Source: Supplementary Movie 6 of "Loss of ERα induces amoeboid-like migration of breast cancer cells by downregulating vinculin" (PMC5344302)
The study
The authors ask how oestrogen receptor alpha and vinculin, a protein of focal adhesions that links the matrix to the actin cytoskeleton, bear on the shape, protrusions and migration of human breast cancer cells in a 3D matrix.

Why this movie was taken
It is one of a set of example movies from a comparison of control MCF-7 cells with MCF-7 cells whose vinculin gene was deleted by CRISPR/Cas9. The caption does not say which of the two is shown here. Cells were embedded in Matrigel overnight and filmed without a label by phase holographic imaging (HoloMonitor M4, 40x objective); the grey level comes from the holographic phase signal, not from a fluorescent marker. A serum-containing Matrigel insert, meant as a chemoattractant, was placed to the right of the observation point. Single panel. The methods give one image every 2 min, recordings of 4 h and playback at 15 frames per second; no clock is printed. The printed scale bar is 44.3 µm long in total.

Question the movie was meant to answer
What protrusions, if any, does the cell make, how large are they and how long do they last, and does its outline or position change?

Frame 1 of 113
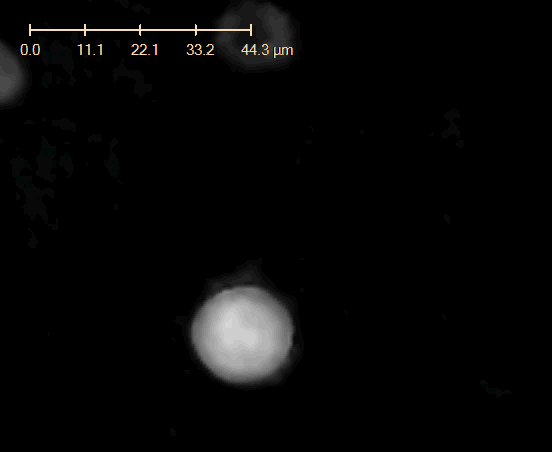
A single MCF-7 breast cancer cell sits in Matrigel, a basement-membrane gel rich in laminin and collagen IV. Such a cell normally grips its matrix through integrins. Vinculin joins these, via talin, to actin, so that actin polymerisation can push out a protrusion and myosin can pull against it. Without that link, protrusions may still form but would probably transmit force poorly. Oestrogen receptor-positive MCF-7 cells are generally epithelial and weakly migratory. The experiment asks whether vinculin changes their protrusions and movement toward serum, though we do not know whether this cell has it.

For now the cell is rounded and shows no front or rear: its body is nearly circular, about 20 µm across, as expected if cortical tension dominates over adhesion. The phase signal, which rises with thickness and refractive index, is strongest in the middle, fitting a near-spherical cell with its densest contents there. The cell edge is not entirely bare, however. A faint, low-mass peak stands about 5 µm off one side, roughly at right angles to the serum direction, with a thinner fringe on the lower flank facing the serum. These are probably thin lamellar or bleb-like protrusions, but one frame cannot exclude out-of-focus membrane or gel, nor show movement. Two fainter neighbours lie well apart, without visible contact.

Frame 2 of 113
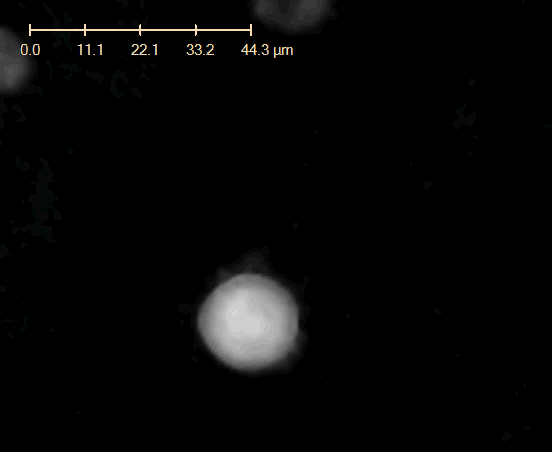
The cell has not migrated over this interval, which is about 2 min by the methods. Its body shifts by nearly 3 µm, but the neighbour at the left border moves by about the same amount in the same direction, so the gel or stage probably drifted and carried both. The other neighbour travels roughly 10 µm, far faster than MCF-7 cells crawl. It is probably loosely held and carried by fluid or settling gel, perhaps at another depth.

Relative to its own body, the cell keeps its round outline and its dense centre, so cortical tension still seems to set its shape. The faint peak moves with the cell and still reaches about 5 µm, which makes attached membrane more likely than stray gel. In other cells a bleb typically expands in 10 to 30 s and is pulled back over 1 to 2 min (PMC4632591), so its persistence slightly favours an actin-supported lamella, though two frames cannot settle this. The small lobe beside it and the fringe on the serum-facing flank look a little more distinct, but the change is too slight to call growth.

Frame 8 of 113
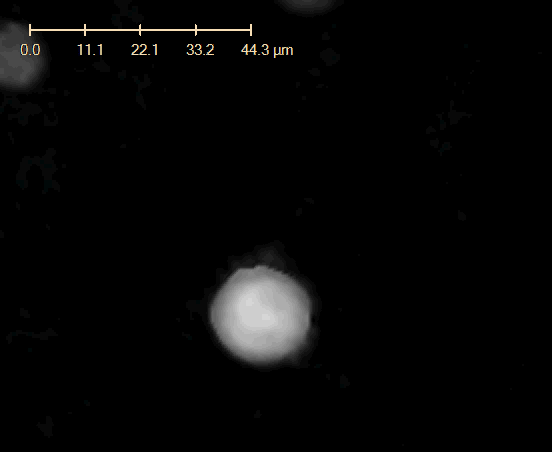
The cell holds its rounded state and makes no net migration over about 12 min. Its body shifts about 3 µm toward the serum side, but the left-hand neighbour moves about as far in that direction, so shared drift explains most of this. The upper neighbour now largely follows the drift too, with only a few extra micrometres of its own.

The main peak lasts throughout and still reaches about 5 µm, roughly at right angles to the serum direction. A simple bleb would usually have retracted by now, so an actin-supported lamella or stably tethered membrane is more likely, though attached gel remains possible. The fringe on the lower serum-facing flank also persists but wavers without net extension. Either actin assembly at these sites is balanced by retrograde flow, or they are largely static; neither visibly pulls the body. The stepped outline beneath the peak comes and goes, so it probably reflects phase reconstruction rather than cortical reshaping.

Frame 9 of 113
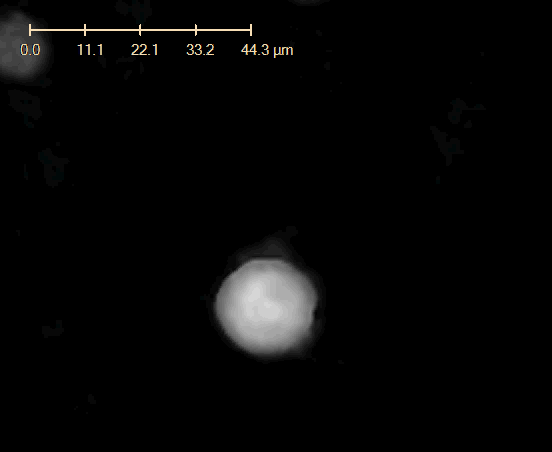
The cell stays rounded and does not migrate over this roughly 2 min step. Its body shifts about 2 µm, but both neighbours move in much the same direction by a similar amount, so the gel or stage is again carrying all three.

The main peak persists on the same side, which further weakens the simple-bleb reading. A very faint wisp now continues from its tip, leaning toward the serum side and taking the reach to perhaps 6–7 µm. If this is membrane, a thin actin-filled process may be extending from the lamella. It is barely above background, however, so gel or debris beside the tip is equally possible, and one lean is not chemotaxis.

The serum-facing flank shows a small notch just above the fringe, where a dark spot already lay. Local cortical contraction could produce it, but so could a phase-reconstruction error. The fringe itself shows no clear growth, and nothing suggests that either protrusion pulls the body.

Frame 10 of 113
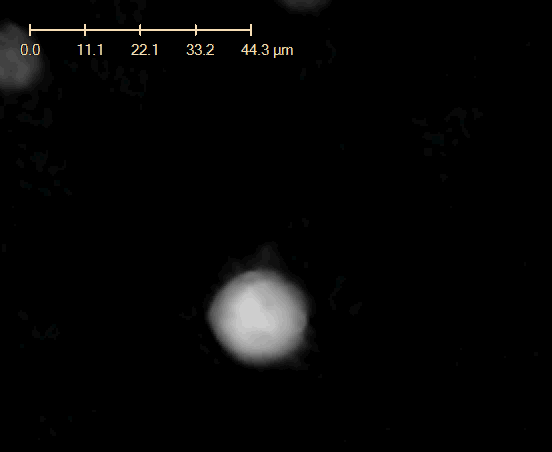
The cell stays rounded and still does not migrate. Its body is carried about 2.5 µm, this time away from the serum, and the left-hand neighbour goes with it, so drift of the gel or stage explains the step.

The largest change is in the whole outline, which softens and loses about 9% of its area within one 2 min step, leaving a blunt point on the flank away from the serum. A sudden cortical contraction should pack the same mass into a smaller area, yet the total phase signal falls by about 10% as well. A change of focus or phase reconstruction is therefore likelier than real shrinkage.

The main peak keeps its place on the cell and its reach of about 5 µm, though it looks a little narrower. Lasting structures that travel with the body fit a thin actin-supported lamella or tethered membrane. The wisp at its tip can no longer be seen joined to it, but in so soft a frame a process this faint could simply drop below detection, so this is not evidence of retraction. The flank notch has largely smoothed out, and the serum-facing fringe shows no convincing growth, so the cell has still formed no visible leading edge.

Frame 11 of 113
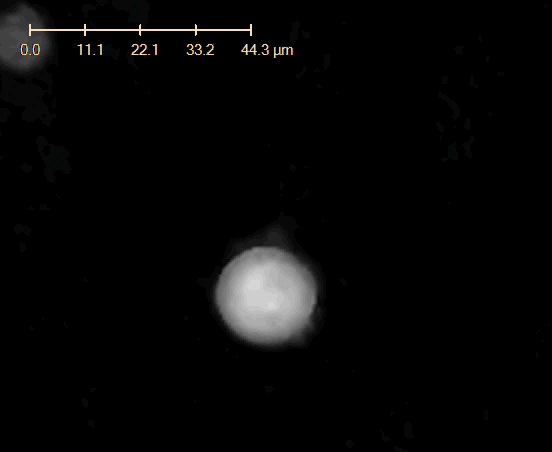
The cell stays rounded at about 20 µm and still does not migrate. Its body is carried 4 to 5 µm, mostly at right angles to the serum direction, but the left-hand neighbour makes nearly the same move, so the gel or stage drifted again.

The outline recovers almost everything it lost in the last step: its area rises by about 12% and the total phase signal by about 14%, all round the cell at once. Cell volume and dry mass do not swing this far and back within 4 min, so focus or phase reconstruction, not cortical contraction and relaxation, explains both steps.

The lower serum-facing lobe looks denser as part of the same recovery, but it still reaches about 2 µm beyond the round outline, as it did before, so no new bleb or lamella has filled there. The main peak persists with a reach of about 5 µm and a broader base, and the faint wisp leaning from its tip is back. It may be a thin process near the detection limit, though gel remains possible.

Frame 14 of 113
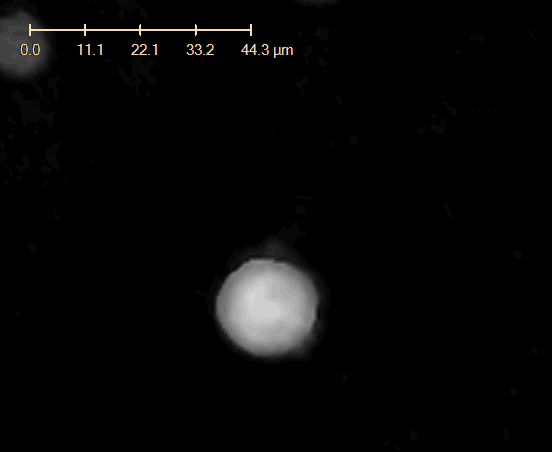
The cell stays rounded over these roughly 6 min, about 20 µm across, and cortical tension still seems to outweigh any pull from its protrusions. Its body shifts only about 2 µm, and the left-hand neighbour moves in much the same direction by rather less, so at least part of this is again drift, and the small remainder is too uncertain to call migration.

The outline softens and shrinks by about a tenth for two frames, then is crisp and full again. Such a return to the starting size fits a focus or reconstruction change better than repeated contraction.

The main peak persists without clear growth. The faint wisp leaning from its tip travels with the cell but comes and goes in length, at most reaching about 8 µm from the body. That fits a thin attached process near the detection limit, probably actin-filled or a membrane tether, although a strand of gel stuck to the cell would behave alike.

The lobe on the lower serum-facing flank holds its reach of about 2 µm. Sustained cytoplasmic filling there is therefore unlikely, and no leading edge has formed.

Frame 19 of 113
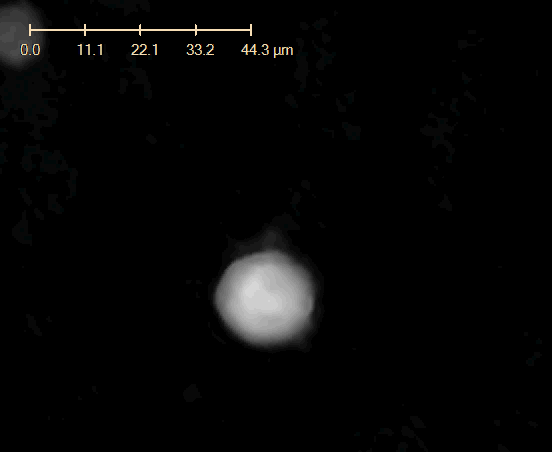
The cell remains rounded and non-migratory over about 10 min. Its whole outline softens and loses about a tenth of its area between the first two frames of the interval, and mostly stays so. The total phase signal drops with it, so this again looks like focus or phase reconstruction rather than sudden contraction. With the softer edge, the flank facing away from the serum ends as a blunt corner, as it did in the earlier soft frames. Uneven cortical actomyosin or a local matrix attachment could produce a corner at one site, but its visibility clearly depends on the state of the edge. The 2 µm shift of the body is matched by the left-hand neighbour, so this is drift.

The main peak has now lasted about 36 min at 5 µm or slightly more, and the shoulder beside it is more distinct. A thin, stable actin-supported lamella fits best, with attached gel still possible. The wisp at its tip varies in length and fades at times. A notch on the serum-facing flank deepens briefly and then largely fills, without lasting retraction or a new protrusion.

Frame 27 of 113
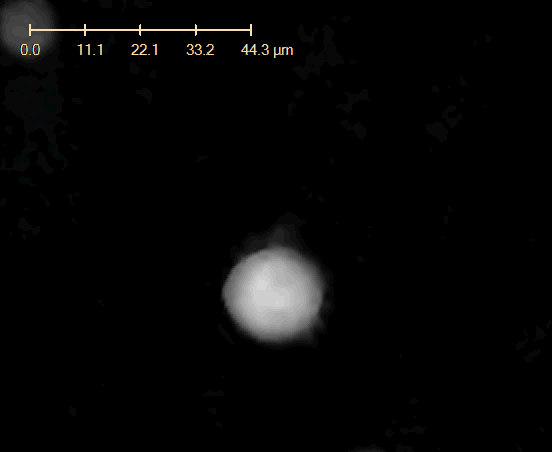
The cell's serum-facing cortex looks uneven over these roughly 16 min, while the cell itself stays rounded and does not migrate. Two small knobs, about 1 to 2 µm high, break up the fringe on the lower part of that flank. Similar knobs already showed there in the softer frames before the last note, so they are a recurring unevenness at one site rather than new outgrowths. Small blebs or short actin-driven ruffles could look like this, but the knobs are near the resolution limit and do not advance, so they are not a leading edge.

The main peak and its shoulder persist after about 52 min. The peak has slowly gained ground: its well-defined part averages nearly 1 µm farther from the cell centre than in the first 18 min, and the phase signal in it is about a third higher, although the rest of the outline has not moved outward. Slow actin-driven extension would fit, as would membrane or gel collecting along a tether. The blunt corner on the opposite flank also lasts through sharper and softer frames, so a focus change alone is now less likely to explain it. The body's shift of nearly 2 µm toward the serum is matched by the left-hand neighbour, so it is drift.

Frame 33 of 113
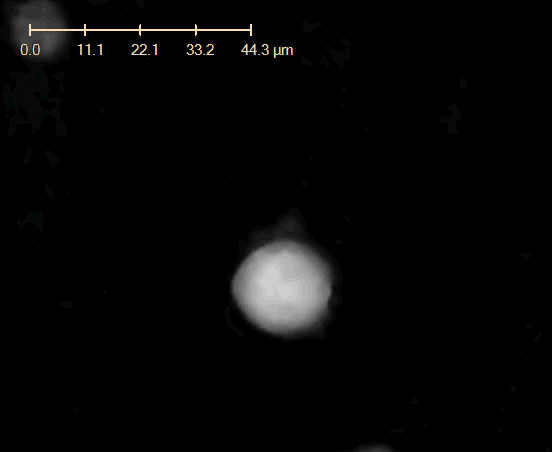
The cell remains rounded and non-migratory over these roughly 12 min, its protrusions neither growing into a front nor fully retracting. The main peak and its shoulder persist after about 64 min and still reach about 6 µm from the body. Such stability favours a slowly turning-over actin structure, tethered membrane or attached gel over repeated blebbing.

The serum-facing knobs now blend into a softer fringe, with a small notch above them that varies from frame to frame. This weakens my suggestion of a locally more active cortex, since reconstruction flicker at a thin, uneven edge could produce the same changes. The blunt corner on the opposite flank lasts, so it probably reflects a real, stable asymmetry in cortical tension or attachment.

The body moves about 2 µm, toward serum and upward. The upper-left neighbour shares the serum-ward part but shifts slightly downward, so uniform drift cannot explain everything; uneven gel movement is likelier than migration, given the unchanged shape.

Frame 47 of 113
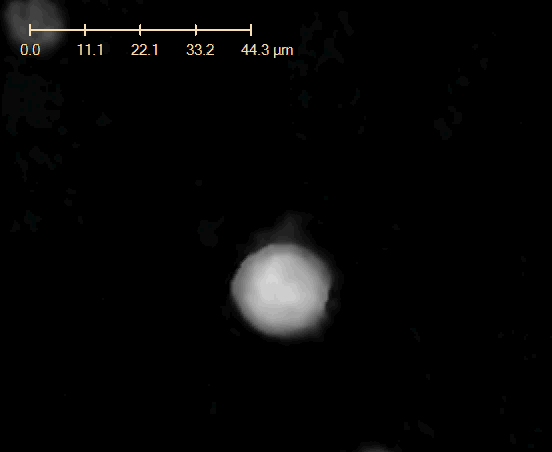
The cell neither migrates nor polarises over these roughly 28 min, remaining about 20 µm across and nearly round. Its centre shifts by less than 1 µm. The upper-left neighbour moves 1 to 2 µm in a different direction, so this small displacement does not indicate chemotaxis.

The main peak and its shoulder have now lasted about 92 min, reaching roughly 6 µm. Since the start the peak's tip has crept out by about 1 to 1.5 µm, so it is slowly extending or accumulating material rather than strictly static, but at a rate near 1 µm per hour, far below that of a working lamellipodium. The cortex beneath it looks flatter, and has done so for most of the interval. A thin lamella tied to the gel could pull the cortex flat, though a phase threshold error at the peak's base could mimic this.

The serum-facing notch is nearly absent at first, then returns above the soft lobe and is roughly 0.6 µm deep in the last frames. An uneven cortex at one site fits this, but the lobe does not advance, so no leading edge forms.

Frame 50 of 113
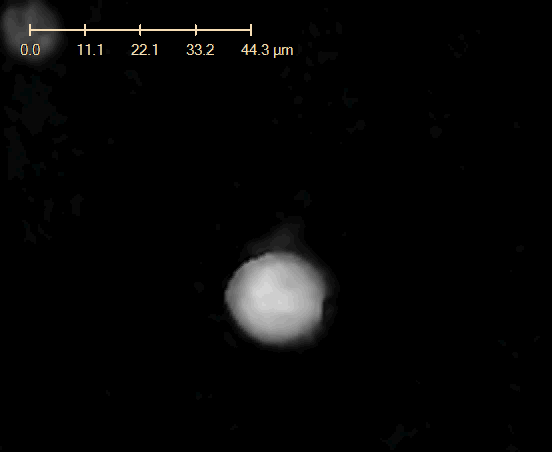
The cell stays rounded, about 20 µm across, and does not migrate over these roughly 6 min. Its body moves about 2 µm, slightly away from the serum and mostly at right angles to it. The upper-left neighbour shifts in a similar direction, so drift of the gel or stage is the likely cause.

The main peak and its shoulder travel with the body after about 98 min and still reach roughly 6 µm, showing no net growth or retraction. A slowly turning-over lamella or a passive tether remains likeliest, with attached gel possible.

The cortex beneath the peak alternates between flat, rounded and stepped from one frame to the next. That weakens my last note's suggestion that the peak pulls it flat: phase-threshold flicker is now the simpler explanation. The serum-facing notch also changes shape, ending as a straight cut, but it does so without any protrusion advancing, so the cell still has no leading edge.

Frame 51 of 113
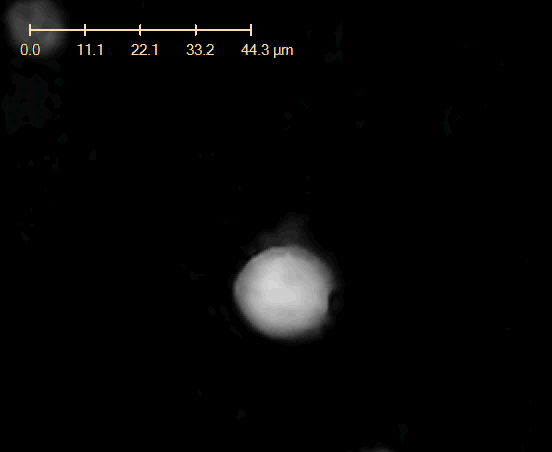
The cell stays rounded, about 20 µm across, and makes no clear migratory step over these roughly 2 min. Its body moves about 2 µm, up and toward the serum, but the upper-left neighbour moves the same way by 1 to 1.5 µm. Drift of the gel or stage therefore explains most of this, and the small remainder is too uncertain to call chemotaxis.

The main peak travels with the body and still reaches about 6 µm after roughly 100 min, again fitting a stable lamella, tether or attached gel. Its shoulder spreads slightly farther along the cortex, but by too little to count as new actin-driven growth. The cortex beneath it is smoother again, in keeping with phase-threshold flicker.

The serum-facing notch is now a sharper bite, about 1 µm deep, at its usual site. Local cortical contraction could deepen it, but its past flicker makes a reconstruction error at least as likely.

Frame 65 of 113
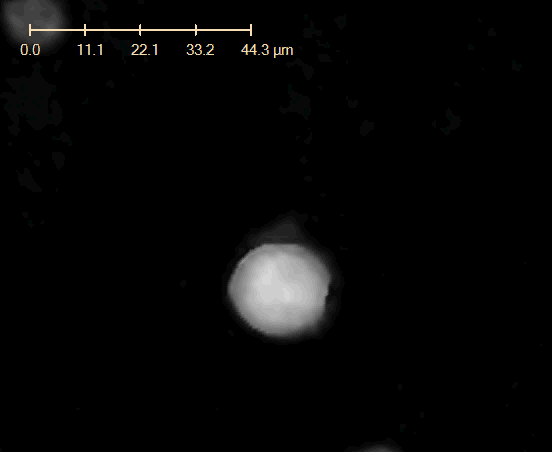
The cell stays non-migratory over these roughly 28 min, rounded and about 20 µm across, with cortical tension still apparently dominant. Its body ends about 1 µm from where it began, slightly away from the serum. The upper-left neighbour moves 1 to 2 µm in a broadly similar direction, so this is probably drift. In the last few minutes the whole outline widens by roughly 7% in area while the total phase signal rises too, which again points to a focus or reconstruction change rather than spreading.

The main peak remains anchored at the same cortical site after about 128 min. It ends slightly blunter, at about 5 to 6 µm, and merges with its shoulder into a more triangular skirt, a change too small to call retraction. Slow actin turnover or a passive tether would both fit.

The corner away from the serum recurs at one site with varying sharpness, which supports a lasting cortical asymmetry or attachment. The serum-facing notch varies between a bite, a straight cut and a small step, but on average it stays at about 0.7 µm rather than filling in as it did during the first hour. A slow local inward change of the cortex is possible, or the edge there has become harder to reconstruct. The lobe below it has not advanced.

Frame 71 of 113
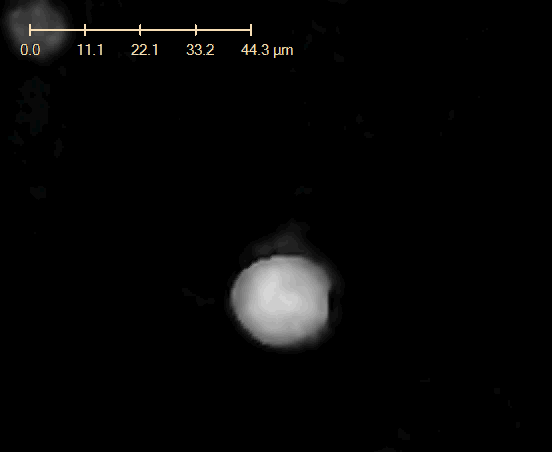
The cell stays rounded, about 20 µm across, and non-migratory over these roughly 12 min. Its body moves about 2 µm at right angles to the serum direction, but the upper-left neighbour shifts similarly and the lower one leaves the field the same way, so drift of the gel or stage carries all three.

The main peak persists after about 140 min, reaching 6 to 7 µm without losing signal at its tip. Its shoulder looks more separate because the cortex beneath has become flattened and ragged over the last few minutes, with a thin empty gap between body and shoulder. Local contraction could draw that edge inward, but the change followed a brief softening of the whole cell, in which its area fell by about 15% and rebounded within a few frames, so focus and phase-reconstruction error are likelier.

The serum-facing notch nearly vanished during that softening, then returned as a straight cut, which also favours an optical contribution. The opposite corner ends rounder, so its asymmetry may be less fixed than I suggested. No leading edge has formed.

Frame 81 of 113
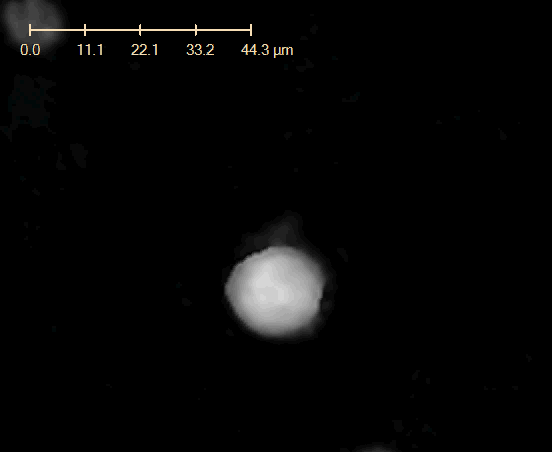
The cell keeps its rounded, non-migratory state over these roughly 20 min. Its body, still about 20 µm across, moves about 2 µm, slightly away from the serum and mostly at right angles to it. The upper-left neighbour moves similarly and the lower one re-enters the field in the same direction, so the gel or stage is probably drifting.

The main peak persists after about 160 min at roughly 6 µm. A slowly renewed lamella, a tether or attached gel all remain possible. The ragged gap between the body and the shoulder beside the peak, new in the last interval, is still there in most crisp frames and closes in the soft ones. Membrane pulled inward should not reappear with focus, so a reconstruction failure at a steep edge remains the likelier cause.

The corner away from the serum returns at its old site. It is most pointed when the whole edge softens and rounder when the edge is crisp, however, so focus probably exaggerates a small real asymmetry. The serum-facing notch almost fades during the same softening, then returns, with no protrusion advancing there.

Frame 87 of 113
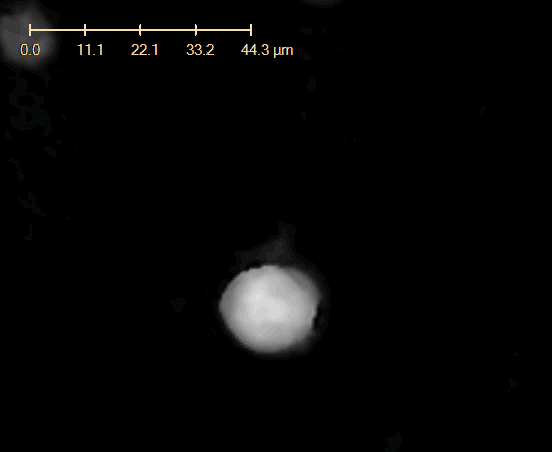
The cell remains rounded, about 20 µm across, and non-migratory over these roughly 12 min. Its body moves 3 to 4 µm, nearly all in the last 2 min and mostly at right angles to the serum direction. The upper-left neighbour jumps similarly and the lower one leaves the field the same way, so the gel or stage moved.

At about 168 min the flank beside the main peak seems to lose a wedge about 2 µm deep with a straight edge, then is whole in the next frame. Contraction or a retracting bleb should curve the cortex and draw in the neighbouring membrane, yet the shoulder stays outside the gap, so a phase-reconstruction failure is far likelier. The similar dark, straight-edged notch on the serum-facing flank may therefore be partly artefact too.

The main peak persists after about 172 min, its narrow tip now reaching perhaps 7 to 8 µm. Slight actin-driven extension is possible, but the faint wisp has varied this much before.

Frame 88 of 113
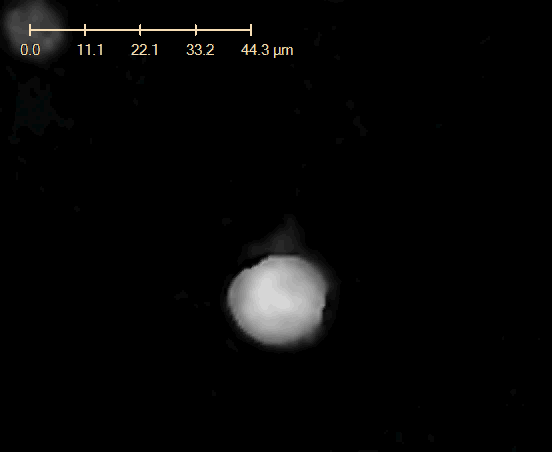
The cell stays rounded, about 20 µm across, and does not migrate over these roughly 2 min. Its body moves about 2.5 µm, up and toward the serum, but the upper-left neighbour shifts in the same direction by nearly as much. The gel or stage has therefore probably drifted again, and the serum-ward part is not evidence of chemotaxis.

The main peak travels with the body after about 174 min and still reaches 7 to 8 µm, with a more tapered tip. Its attachment is clearly durable, but a two-frame hold does not establish actin-driven extension.

Beside it, the cortex shows a ragged step about 1 µm deep, while the faint shoulder stays outside the gap. As with the wedge in the last note, a phase-reconstruction failure is likelier than contraction, which should draw the shoulder inward. The serum-facing notch is shallower and the soft lobe below it has not advanced, so no leading edge has formed.

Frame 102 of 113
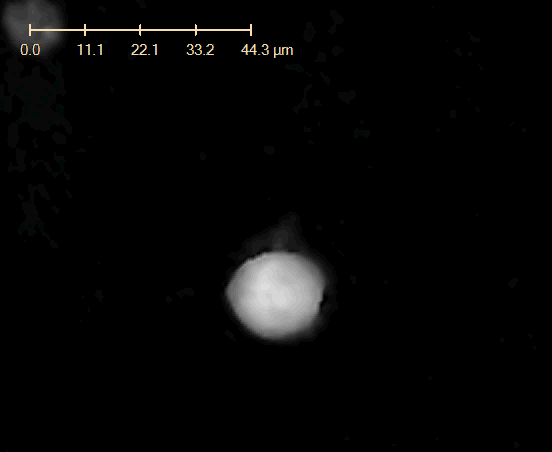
The cell stays rounded and unpolarised over these roughly 28 min, about 20 µm across, so its cortex still seems to hold the shape against any pull from the protrusions. Its body moves only about 1 µm, mostly at right angles to the serum direction, and the upper-left neighbour moves much the same way, so this is drift rather than migration.

The main peak and its shoulder are still attached at the same cortical site after about 202 min. The tip looked shorter for a time and is back at 7 to 8 µm, so the longer reach of the last notes is fluctuation rather than sustained actin-driven extension.

The ragged step beside the peak filled in, then returned more shallowly with the shoulder still outside it, again favouring a reconstruction error. The corner away from the serum sharpened as the whole edge softened, but remains now that the edge is crisp, supporting a small real asymmetry in tension or attachment. The serum-facing notch faded and returned without any protrusion advancing.

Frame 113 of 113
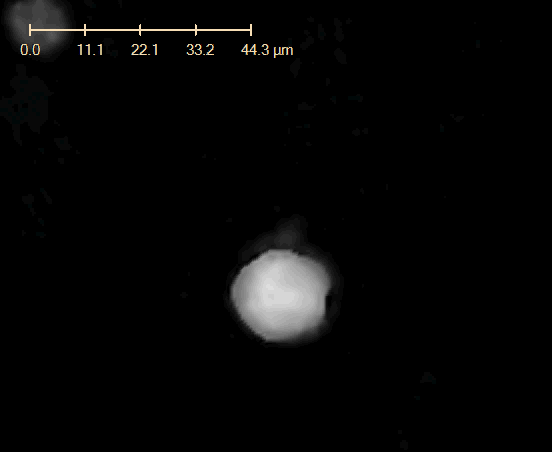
The cell ends rounded and without a front or rear, so cortical tension probably still sets its shape. It does not end quite as it began, however. In similarly crisp frames its projected area is about 9% smaller than at the start, its diameter across the serum direction has fallen from about 19 to 18 µm, and its flanks look steeper. Slow rounding up or cortical compaction would do this, although some drift in focus cannot be excluded. Over these roughly 22 min its body wanders back and forth and ends about 1 µm toward the serum. The upper-left neighbour ends shifted about as far the same way, so this is drift, not chemotaxis.

The main peak has lasted from the first frame to about 224 min, ending blunter at 6 to 7 µm, within its usual range. Such durability argues against a simple bleb, but a slowly renewed actin lamella, a tether and attached gel cannot be separated without labels.

The corner away from the serum sharpens and rounds repeatedly but is still measurable in the crisp last frame, more so than in the first, which keeps a small real asymmetry likely. The serum-facing notch is now nearly always present, about 1 µm deep, and ends as a straight cut with no protrusion advancing.

Weak force transmission without vinculin could give this behaviour, but so could a weakly migratory control cell, so the movie cannot identify the genotype.

